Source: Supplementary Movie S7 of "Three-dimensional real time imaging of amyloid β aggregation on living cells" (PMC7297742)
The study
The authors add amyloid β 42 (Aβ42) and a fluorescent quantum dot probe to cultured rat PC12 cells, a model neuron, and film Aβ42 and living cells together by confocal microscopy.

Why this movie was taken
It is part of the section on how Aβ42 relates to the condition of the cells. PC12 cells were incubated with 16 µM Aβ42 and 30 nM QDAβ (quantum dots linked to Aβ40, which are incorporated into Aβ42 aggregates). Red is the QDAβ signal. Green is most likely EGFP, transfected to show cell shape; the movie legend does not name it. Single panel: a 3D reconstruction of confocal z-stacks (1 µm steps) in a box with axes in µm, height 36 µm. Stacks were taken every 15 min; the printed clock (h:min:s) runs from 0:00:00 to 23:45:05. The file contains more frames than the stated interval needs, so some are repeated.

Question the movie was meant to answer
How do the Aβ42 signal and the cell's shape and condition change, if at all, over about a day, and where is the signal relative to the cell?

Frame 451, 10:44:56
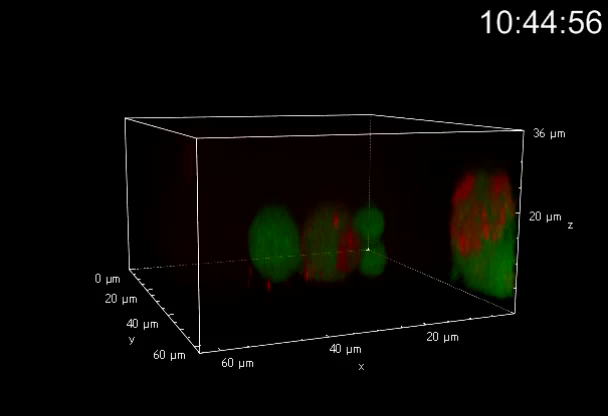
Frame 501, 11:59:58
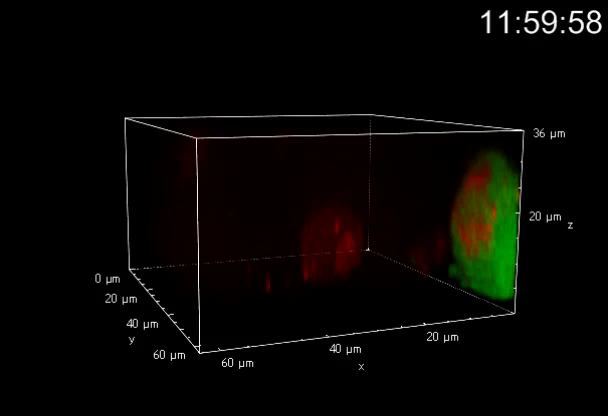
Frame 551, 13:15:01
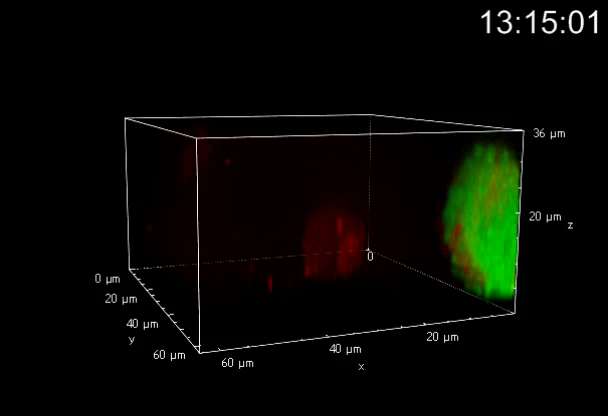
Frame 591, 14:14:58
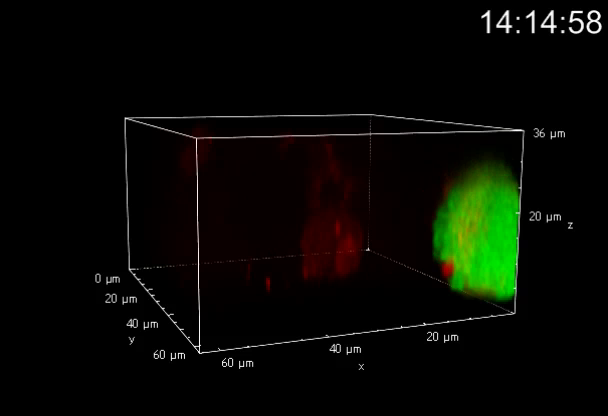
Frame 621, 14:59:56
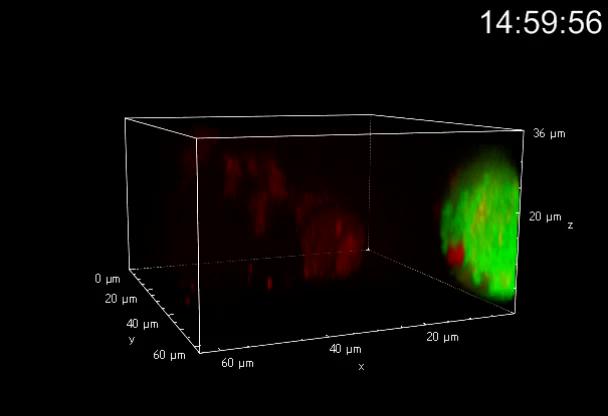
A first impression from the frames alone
Bound Aβ42 stays on the core and is almost excluded from blebs. Seen: lobes on the central cell from 9:30, and on the second cell from 15:30, carry almost no QDAβ, while streaks and patches remain on the bodies between them. This holds through more than two hours of bleb remodelling in each cell. Established: blebs form where membrane separates from cortical actin, and new bleb membrane initially lacks cortex. Inference: Aβ42 may be tethered through cortex-linked sites, or form a stiff crust that cannot flow into blebs and directs blebbing to bare membrane. Internal aggregates trapped in the core would give a similar pattern.

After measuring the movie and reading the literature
Amyloid stays on cell body, not on blebs
In both of the two amyloid-coated nerve-like cells seen in one movie, the labelled amyloid stayed on the cell body while the balloons that swelled out before death showed almost none.

Two PC12 cells in this movie swell into smooth lobes and then abruptly lose their green cytosol. In both (2 of 2, one experiment), labelled Aβ42 stays on the body and the lobes show almost none. The decisive test, optical sections with a membrane marker, cannot be run on these files, so the pattern is seen but its cause is not tested.

On the central cell the large lobe reads red 3-6 against 28-34 on the body. While the silhouette grew from about 6,000 to 9,100 pixels, the red-bearing area hardly changed and its summed red did not fall. On the second cell, lobes read red 2-4 beside red-rich regions of 81-93.

The 3D view exaggerates the effect. It is nearly opaque: lobes look less red than the medium, and in the second cell 55-89% of pixels under lobes turn red once the green has gone. Two checks support the central cell. Almost nothing red appears where its lobes had been, although they may have burst. And the paper's projection, which cannot hide red behind a lobe, shows green lobes around a red-dotted body. The second cell lacks such a check. Movie S4 is weak support: its thin lobes often read above the medium.

What holds the label back? I favour surface aggregates that cannot flow (about 55%). The second cell's label is a thin rim in projection. Blebs arise where membrane leaves the cortex (established), so material fixed to the body by cortex-linked sites, size or stiffness would be left behind (inference). Internal label is the serious rival (about 30%): the paper reports uptake, and the body loses green while lobes keep it.

The stronger idea, that a crust steers blebs to bare membrane, has a hint in one cell. The first lobes of the second cell came from areas already poor in label, even at equal distance from the edge, and shifted maps did not reproduce this. But the bias is absent by 15:45, and in the central cell the largest lobe rose beside red dots. I leave it open and unlikely.

The paper shows the pattern in Fig. 6A-C and describes a 'husk' that outlasts blebbing and lysis. In the passages read it neither states nor measures exclusion from blebs. The same group reports aggregates anchoring endothelial cells until they tear. The finding is real, modest and largely visible in the published figure. What is added is the measurement and a second cell.

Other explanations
1. Internal label (endosomes, lysosomes) held in the condensed body while blebs fill with fluid cytosol: about 30%. For: the paper reports uptake of Aβ42 and QDAβ; body green drops while lobes stay green (second cell, frames 651 to 751: red-rich 126 to 23, lobes 141 to 83). Against: rim-localised red in Fig. 6A. It probably contributes.

2. Rendering occlusion as the main cause: about 10%. For: lobe red below medium; red appearing under 55-89% of former lobe pixels in the second cell. Against: body voxels display red and green together; the central cell shows almost no red at lobe positions after green loss; Fig. 6A projection still shows green lobes. The projection covers the central cell's blebs only, so the second cell is less secure.

3. New bleb membrane had too little time to bind label: a component of the main explanation, not separable here. It explains bare blebs, but existing label must still fail to flow in.

4. A stiff crust that chooses bleb sites: about 12% as an addition. One cell, early lobes only; one cell speaks against it by eye.

5. Bright green hiding red by display or spectral effect: under 5%. Dim lobes (green 32) are as red-free as bright ones.

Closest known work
Nearest, opened: PMC7297742 (the source). Same cells; it displays the pattern and names the husk. Left as new: the measurement, the second cell, and the weak early-site bias.

PMC8685982 (opened, passages): same group, QDAβ on brain endothelial cells. Aggregates anchor cells so firmly that cells tear, and actin becomes abnormal. Same idea of aggregates immobilising cells; no bleb sorting in the passages read.

PMC12699424 (abstract only): blebs form by detachment of membrane-to-cortex linkers, directed to where linkers are few. General mechanism; no amyloid.

PMC13213987 (abstract only): integral membrane proteins are redistributed to the bleb base during expansion; not extracellular aggregates.

PMC9174056 (abstract only): Aβ-positive autophagic vacuoles fill large membrane blebs in mouse-model neurons. The opposite arrangement, with internal endogenous Aβ.

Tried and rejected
Registering the central body's red pattern by phase correlation locked onto zero or a 6-8 px jump, so it is not used to claim fixed landmarks. Movie S3 was checked for a dead cell with lobes: wide-field shadowing makes it unreadable. Bleb-site bias disappears with large lobes, so no general claim is made. The Fig. 6A projection could not be measured in the sandbox and was judged by eye. A paper recalled as testing surface cross-linking and blebs was not available, and a search on that topic found nothing closer.

